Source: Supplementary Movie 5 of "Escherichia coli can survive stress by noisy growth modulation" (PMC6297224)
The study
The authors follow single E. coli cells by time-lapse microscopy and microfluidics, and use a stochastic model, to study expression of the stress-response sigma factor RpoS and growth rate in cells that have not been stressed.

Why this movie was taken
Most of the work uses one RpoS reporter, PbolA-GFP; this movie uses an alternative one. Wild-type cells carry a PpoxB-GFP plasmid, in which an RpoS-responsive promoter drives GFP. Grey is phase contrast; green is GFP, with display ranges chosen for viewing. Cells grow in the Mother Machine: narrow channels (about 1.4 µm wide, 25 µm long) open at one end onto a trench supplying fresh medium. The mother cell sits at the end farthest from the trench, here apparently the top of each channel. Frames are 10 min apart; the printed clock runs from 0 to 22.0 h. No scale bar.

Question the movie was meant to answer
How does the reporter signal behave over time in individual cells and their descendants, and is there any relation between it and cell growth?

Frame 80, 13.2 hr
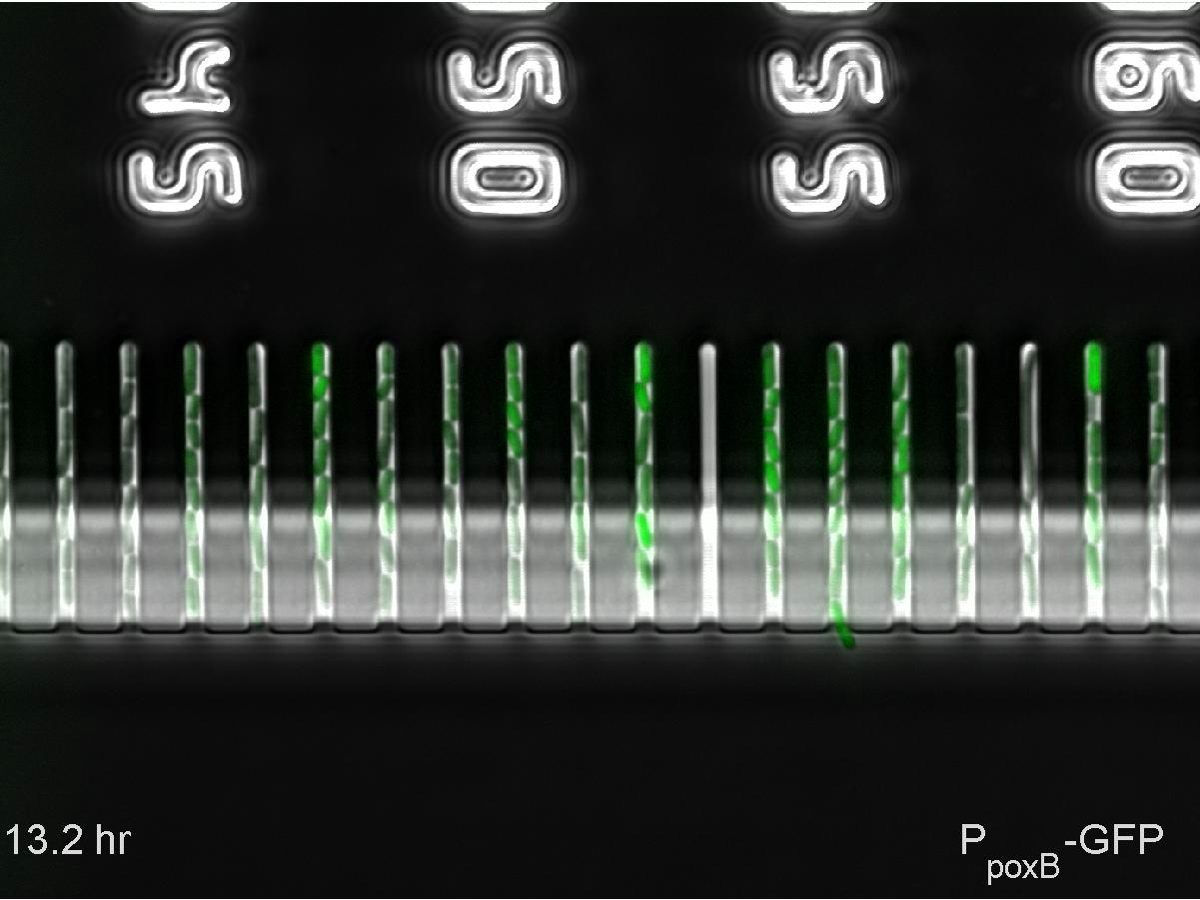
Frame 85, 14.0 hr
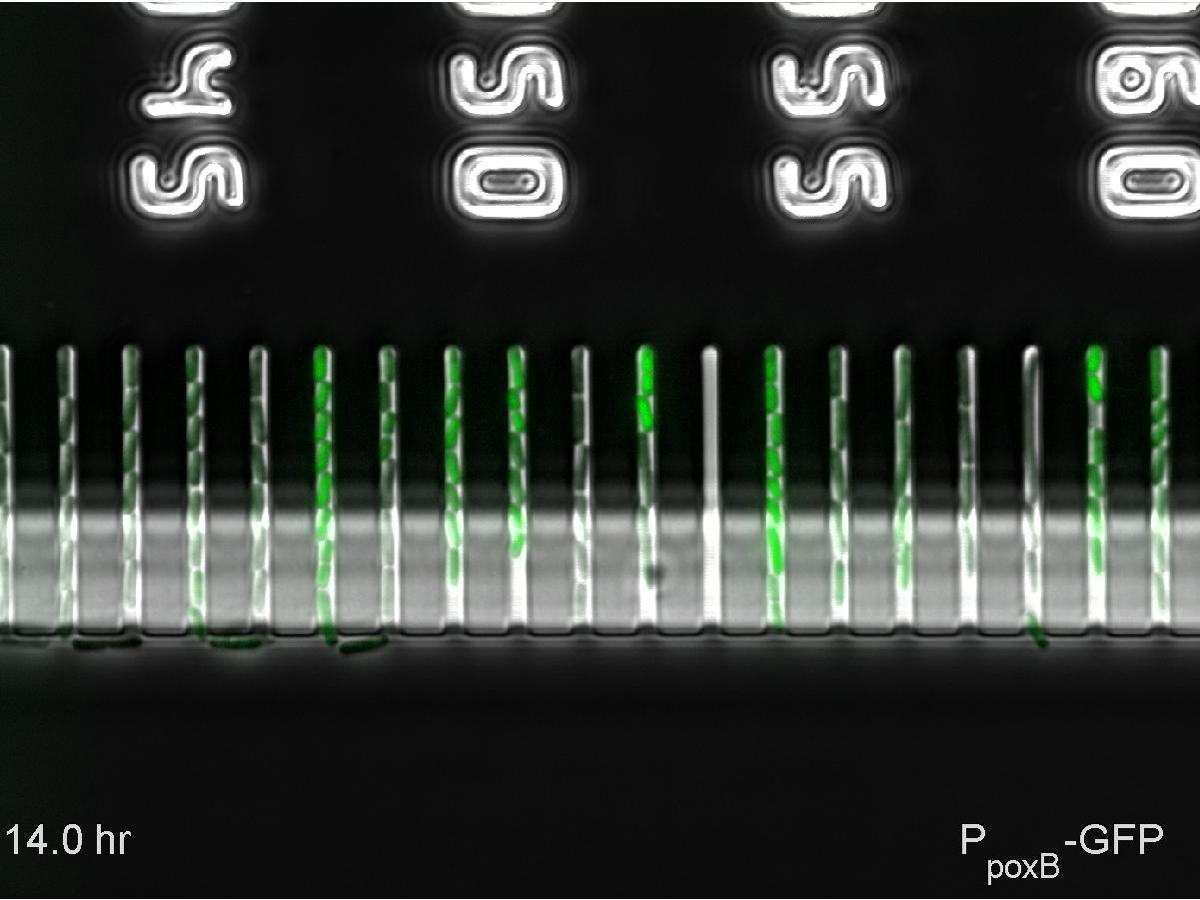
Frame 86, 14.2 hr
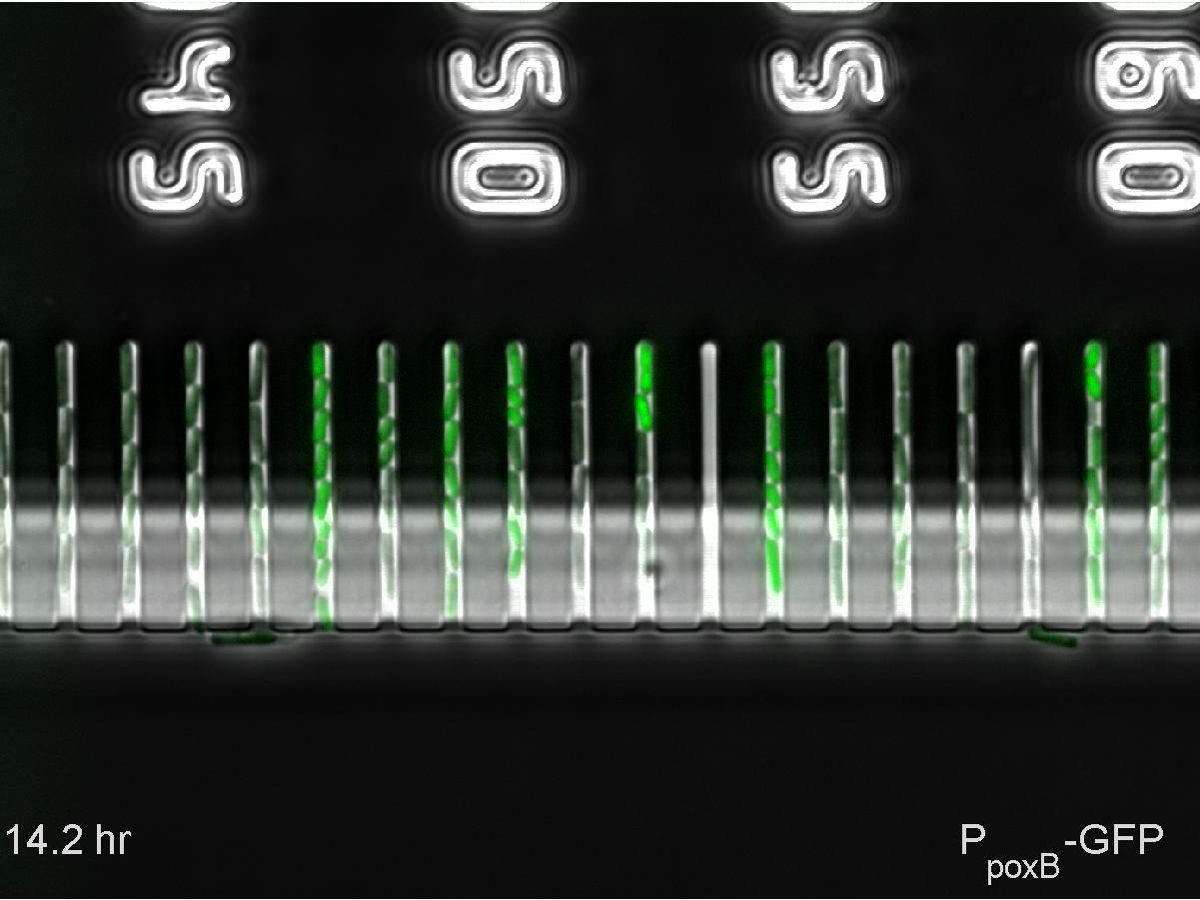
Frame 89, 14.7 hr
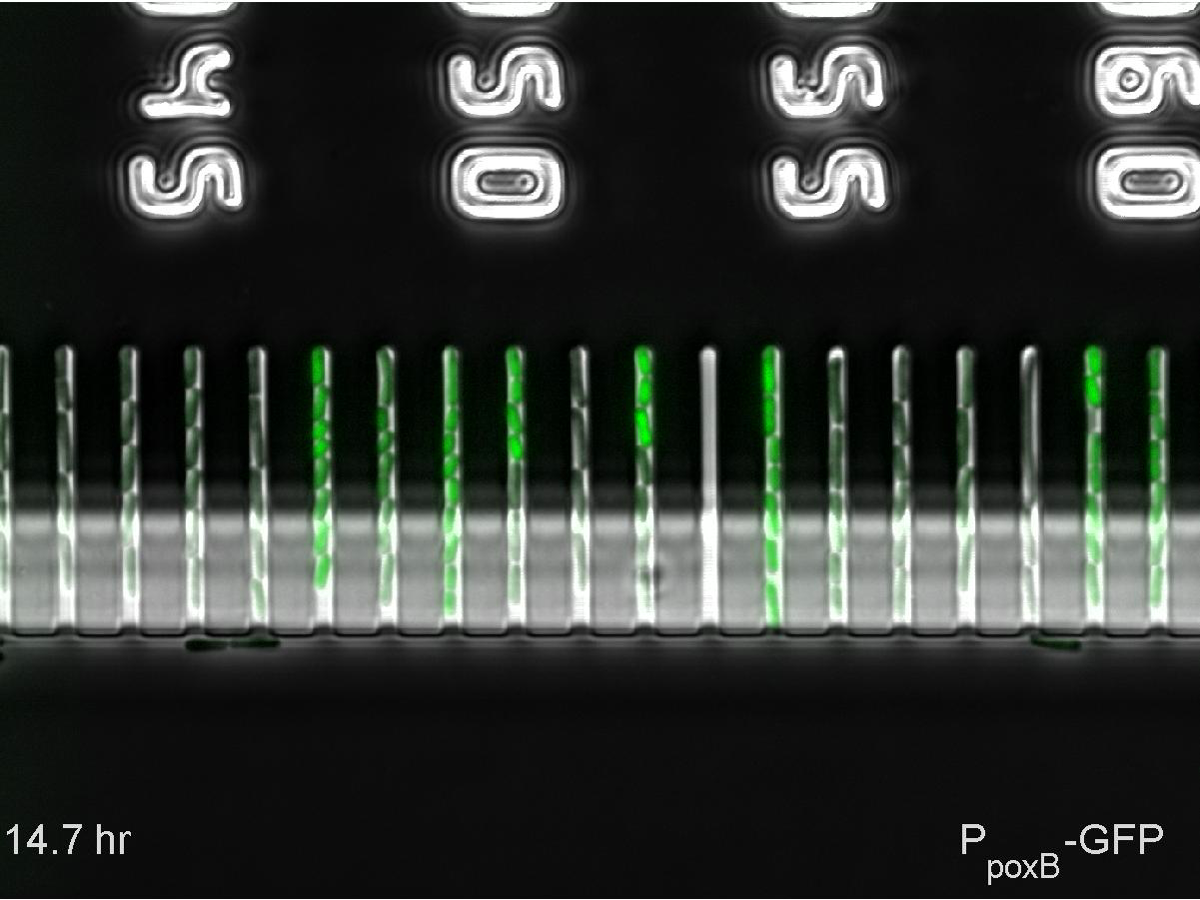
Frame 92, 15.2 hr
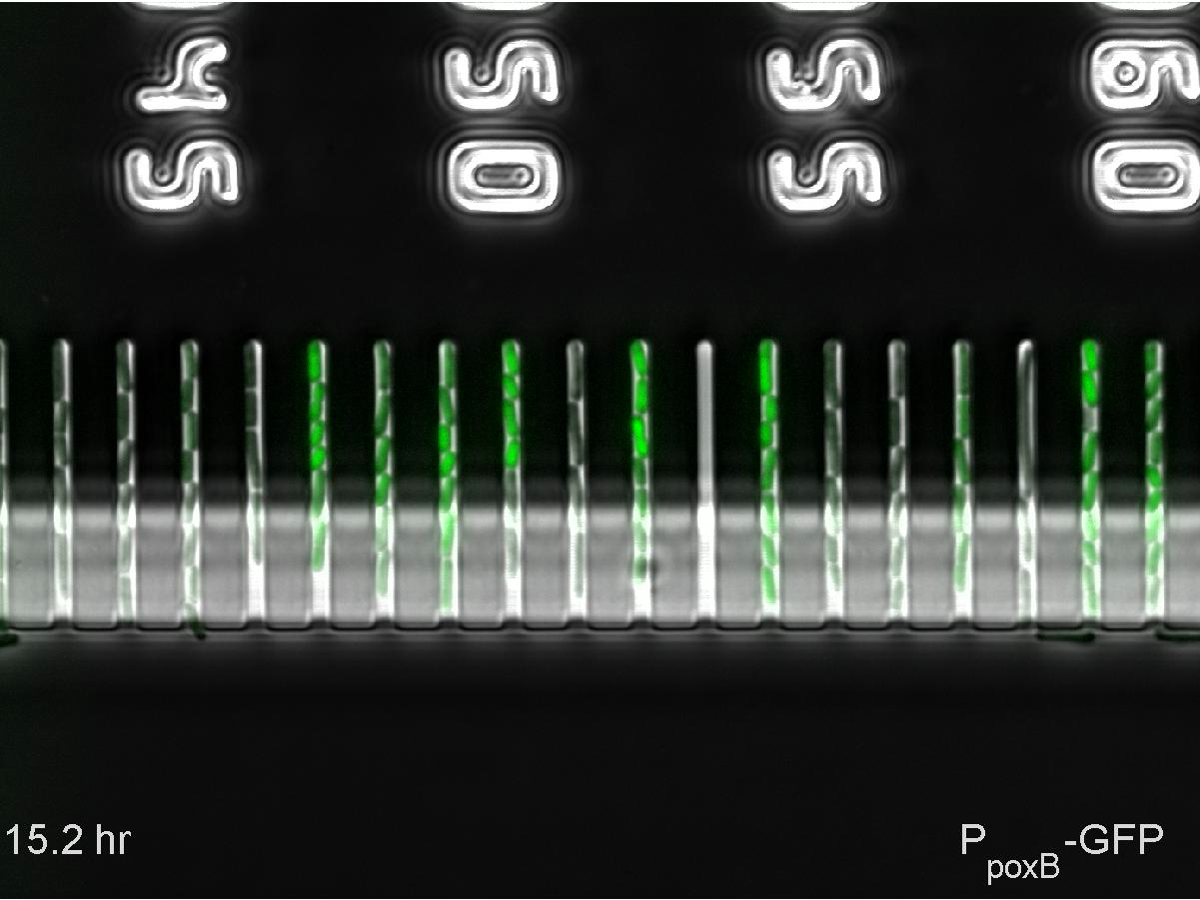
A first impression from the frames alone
Sharp border between slow, bright closed-end cells and fast, dim relatives in the same channel. Seen: bright mothers and their neighbours lengthen little and stay bright, while cells touching them outward elongate faster and are much dimmer. The step often falls between adjacent cells instead of grading along the channel. Known: stable GFP is shared at division and diluted by growth, so close sisters should start out similar. Inference: a sharp, lasting step suggests that growth and RpoS activity diverge within one or two generations and then reinforce each other. Slower growth would raise GFP and perhaps RpoS, and RpoS would slow growth, making a switch-like state more likely than smooth drift. A bias toward the old-pole mother is also possible, but outer cells wash out sooner, which inflates apparent mother persistence.

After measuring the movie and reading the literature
Bright slow bacteria beside dim fast relatives
Some slow, bright bacteria at the closed end really do sit beside much dimmer relatives, and in the three borders traced the two sides began equally bright and drifted apart over hours, which needs no two-state switch but does not rule one out.

Three tests needed to decide the mechanism could not be run: an rpoS-deletion or control-reporter movie, pole-age tracking, and a bimodality test on segmented single cells. What follows establishes a pattern, not its cause.

The borders are real. In three of the four named channels I traced the septum between the bright closed-end cells and the dim cells outside it. In two of the three the division that created it is visible. In all three, GFP on the two sides started equal (0.96 to 1.04) and later differed about 6- to 8-fold. The fourth channel was only counted. Fast growth on the dim side was measured directly at one border, with doubling in 70 and then 46 minutes; elsewhere it rests on the movie-wide trend, in which growth falls gradually as GFP rises. The inner cells are not always slow: in the channel after the gap they doubled in 1.4 hours at both ends of the trace.

Divergence was slow. In the channel six before the gap the ratio was still 1.4 nearly five hours after the division, about one generation of the mother but several of her fast sister's line. Pooled GFP showed no clear second peak, though the display floor and saturation could hide one. In the single sister pair measured, the brighter line made more GFP per length at first (75 against 61) and less later (25 against 42), so the later contrast was mainly dilution. One pair, with an imperfect trace, cannot carry a general claim.

Steps of at least 3-fold occurred in 303 of 2,128 channel-frames, 287 of them inner-bright; about 42 of those lie beside gaps. A hand-tuned simulation without a switch gave 9.5% and 16% inner steps with anticorrelated growth and production, against 13.5% in the data; constant production gave at most 3.8%. A switch is therefore not required, but not excluded. The simulations also favour inner-bright steps, because slow inner cells stay. However, the observed 18:1 bias exceeds their 4:1 to 7.5:1, as does the 20:1 with PbolA; Pblc, at 6:1, does not. An old-pole or closed-end contribution stays open.

The source paper already reports this behaviour as multi-generation RpoS pulses coupled to slow growth. Its Fig. 2a shows such an edge and Supplementary Fig. 5 shows bright slow lineages among dimmer neighbours. What I found missing in the passages read is a sister-pair comparison. The finding is genuine but ordinary; its switch-like inference is unproven.

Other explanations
1. Bistable RpoS-growth switch (about 15%). For: 3 of 3 traced borders end 6-8-fold and last hours; the paper supports mutual inhibition. Against: slow divergence from equal sides, and no clear second peak in pooled GFP. But no formal test was made, the display floor and saturation blur the distribution, and the growth histogram is too irregular (whole-pixel displacements) to judge. Stable GFP would also smooth a fast switch. Not excluded.

2. Old-pole/ageing or closed-end nutrient effect as main cause (about 10%). For: 287 inner against 16 outer steps, a stronger bias than the graded simulations give. Against: constant-production simulations with symmetric inheritance also gave almost only inner steps; in 1 channel (ch12, about f109-123) the mother is dimmer than her neighbours; ch8's bright outer daughter lay beyond dimmer cells at f88-101; bright cells occur in both movies with no closed end. A contribution remains open.

3. Growth dilution alone, constant production (about 5%). For: late production is not higher on the bright side in 1 of 1 sister pair. Against: early production was higher there; 5 of 5 constant-production settings gave steps in only 0-3.8% of channel-frames and too narrow a GFP range.

4. Artefact for the named channels (under 3%). Against: 3 of 3 borders follow continuous septa, with no repeated frames. Gaps do account for about 42 of the 287 counted frames, mostly in ch17, which was not named.

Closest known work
Nearest, and the only paper opened: PMC6297224 (source). Same: slow bright against fast dim lineages, multi-generation persistence, sharp edge visible in Fig. 2a, growth-RpoS feedback. Left as new: only a small measurement of how the two sides of 3 borders diverge after starting equal, and of growth and production in 1 sister pair.

Not opened, abstract openings only: PMC7932692 (how sister bacteria become different over time; I cannot say whether an RpoS reporter is used), PMC11578582 (slower old and faster new daughters), PMC11963536 (asymmetric damage partitioning and persistence).

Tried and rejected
Full-size integer arrays failed without output, redone in 8 bit. Whole-channel cell segmentation was judged unreliable because cells zig-zag, and was not attempted; septum tracing and a flow map were used. In the first flow test the smoothing penalty had no effect on the results; a rewritten version responds slightly but was not re-validated against the traces. Total displacements agreed to within about 7% for 5 of 5 septa in a check, with mean frame errors of 1.0-3.3 px; growth inside dim regions was not validated separately. Constant-production simulations failed to give enough steps. Explaining all of the closed-end bias by geometry was dropped: the data are more biased than the graded simulations.

